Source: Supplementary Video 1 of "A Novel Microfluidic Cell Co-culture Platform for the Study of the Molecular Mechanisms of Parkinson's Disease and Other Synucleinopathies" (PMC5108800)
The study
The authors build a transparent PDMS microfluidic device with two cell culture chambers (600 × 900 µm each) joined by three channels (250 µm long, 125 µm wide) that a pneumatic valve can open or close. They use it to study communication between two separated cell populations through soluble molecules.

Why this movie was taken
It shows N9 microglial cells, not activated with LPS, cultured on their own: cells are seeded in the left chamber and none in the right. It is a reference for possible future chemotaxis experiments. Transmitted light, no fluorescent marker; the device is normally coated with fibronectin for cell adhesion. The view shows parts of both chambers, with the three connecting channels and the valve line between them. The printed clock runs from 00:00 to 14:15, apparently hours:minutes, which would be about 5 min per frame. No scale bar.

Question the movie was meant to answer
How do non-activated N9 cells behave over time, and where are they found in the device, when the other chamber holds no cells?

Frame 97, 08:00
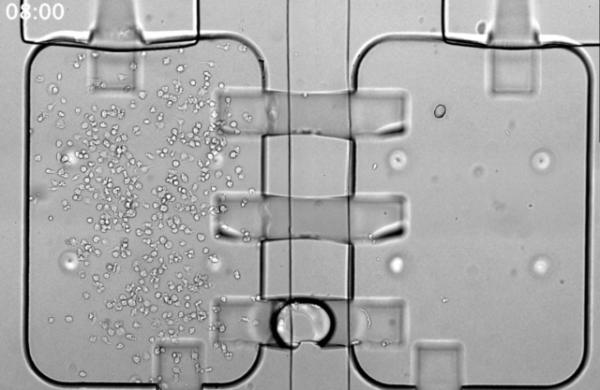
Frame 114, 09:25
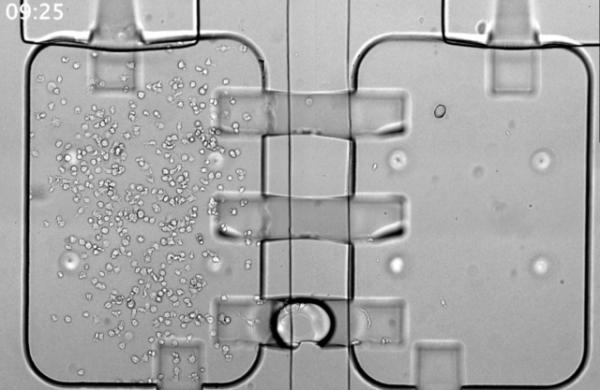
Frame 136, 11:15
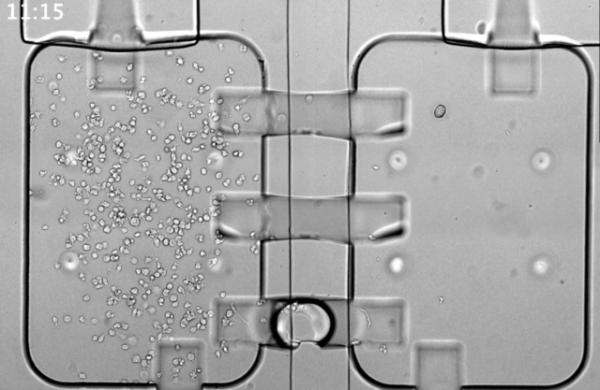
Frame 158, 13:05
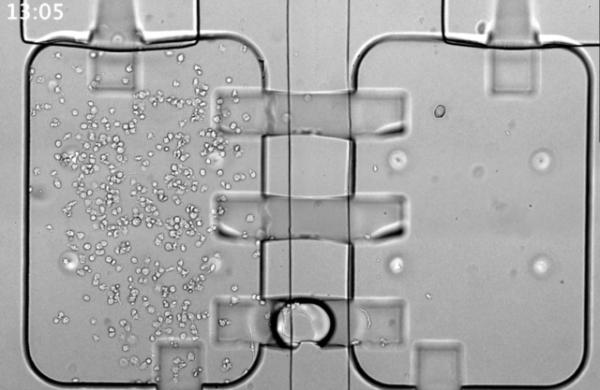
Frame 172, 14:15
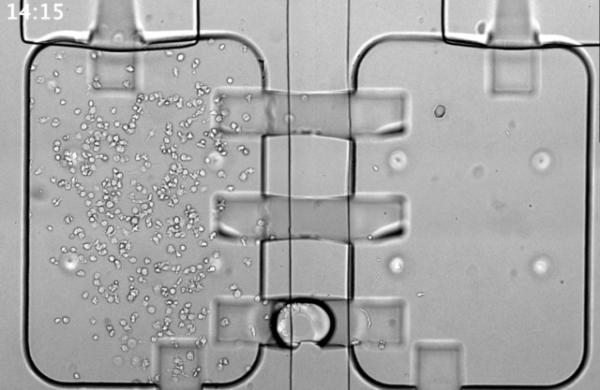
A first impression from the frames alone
A clump still for about four hours crosses the open channel in minutes, then stops on a post. Seen: a lobed clump sits in the middle mouth from about 07:15, lies next to the valve at 11:45, and is in the opposite mouth by 12:10. The notes record a fastest step of about 25 µm/min and arrest on a post by 12:25. A round cell just behind it and both upper-channel cells barely move. Inference: loss of grip followed by drift in weak flow explains the contrast better than attraction. A bout of fast amoeboid movement, or a brief flow pulse confined to this channel, remains possible. The abrupt release after hours of adhesion is unexplained, and counting arrivals would score it as chemotaxis.

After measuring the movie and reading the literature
One dead-looking cell clump drifts across open channel
One small three-lobed clump, formed when a single microglial cell rounded up and broke into lobes, sat still for about three hours, then moved in three jumps through an open channel and stuck on a post in the other chamber, behaving more like an object carried by weak flow than like a crawling cell.

What cannot be tested here comes first: there are no beads, no viability dye and no frames faster than five minutes. Flow, death and loss of grip are therefore inferred, from one object that crossed once.

What is seen is clear. A motile cell in the left mouth of the middle channel rounded up near 07:15-07:20, split into unequal round bodies and became a three-lobed clump by about 08:35. It then stayed within about a micrometre for nearly three hours. It moved in three releases, 3 of 3 towards the other chamber: about 18 µm at 10:25-10:35, about 55 µm at 11:25-11:35, and then from 11:55 across the valve section at 14 and 25 µm/min. It slowed to 6-9 µm/min beyond the mouth, curved down and was on a support post by 12:30. Stage drift is negligible. The crossing was thus stop-and-go, and the first reader's four hours is nearer three.

Four stray cells elsewhere, followed over 272 steps, never exceeded 4.8 µm/min, while the same tracker recovers the clump at 25 µm/min. My earlier comparison with the crowded chamber failed its own control and is withdrawn. In the last release the clump turns as a whole (about 50 and 35 degrees), and it slows where the channel opens into the taller chamber. No neighbour touches it in the frames viewed. Bubble and valve stay put.

Several results do not help. The clump turned about 30 degrees in place at frames 129-135, and the first release cannot be shown to be rigid. Cells in the upper channel are not swept along. A search for other parked objects that jump found no second rightward mover; its one other match went left and down, and it recovered only one of the three known releases.

I keep passive transport of a weakly held, probably dead cell as the best reading, at about 82%, without deciding between steady flow and a pulse. Active movement keeps about 12%.

The paper says N9 cells did not cross. This clump did, and no text, figure opened or supplement mentions it. That residual drift carries weakly attached cells is already in print (PMC10562802); what is new is only this instance. Its use is practical: an arrival count from this reference movie would need a shape or viability check, and the opened-channel state deserves a bead test.

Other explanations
(1) Brief flow pulse at about 11:55-12:30 (a form of passive transport). For: speed peaks there; one upper-channel cell shifts right then. Against: two earlier releases the same way; motion lasts at least six intervals; no net shift of left-chamber cells, though attached cells are poor flow meters. 30%.
(2) Active amoeboid movement or attraction. For: slow in-place turning at frames 129-135; no bead control; fast live cells in the crowded chamber not excluded. Against: 25 µm/min against at most 4.8 in 4 tracked cells (272 steps), whole-body rotation, hours of stillness, origin by fragmentation. 12%.
(3) Bubble or valve movement. Against: rim and valve-line measures stay within about 1 px over frames 140-152 and the same measure sees the valve opening between frames 13 and 16. 3%.
(4) Shove or drag by a live neighbour. None in contact in frames viewed, but 5 min gaps leave room. 2%.
(5) Tracking swap or drift. Same triad in successive frames; registration fixed. 1%.

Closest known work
Nearest: PMC10562802 (opened) says gradient devices often rely on flow or "do not control residual drifts", washing away weakly or non-adhesive cells. Same principle; what is left as new is only this instance: one fragmented cell, parked, released three times and carried across a valved PDMS channel.
PMC7231302 (opened): flow-free chamber built because flow and pressure imbalance disturb chemotaxis tests. Same concern, no such event in the passages read.
PMC3853476 (opened): primary microglia migrate unprompted in fibronectin-coated PDMS channels, top speed 0.66 µm/min, nearly 40 times slower; other cells and narrower channels.
PMC11356282 (opened): BV2 microglia detach under shear of pascals with imposed flow; ours is a weak unimposed flow.
PMC9599855 (abstract only): PDMS loses water by pervaporation, one possible driver.

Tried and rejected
Seeded-chamber speed comparison: withdrawn, positive control failed. Replaced by ungated tracking of 4 stray cells, whose control passed.
Whole-field park-then-jump search: low power, 1 of 3 known releases found; its only other match moves left and down.
Mean drift of left-chamber cells: no signal, insensitive. Bubble or valve shift: none. Upper-channel cells as flow tracers: they behave as attached cells and show no sweep.
Earlier statement that the triad holds one orientation whenever parked: wrong for frames 129-135. Lobe detection failed in most frames before 127, on the dark channel edge.

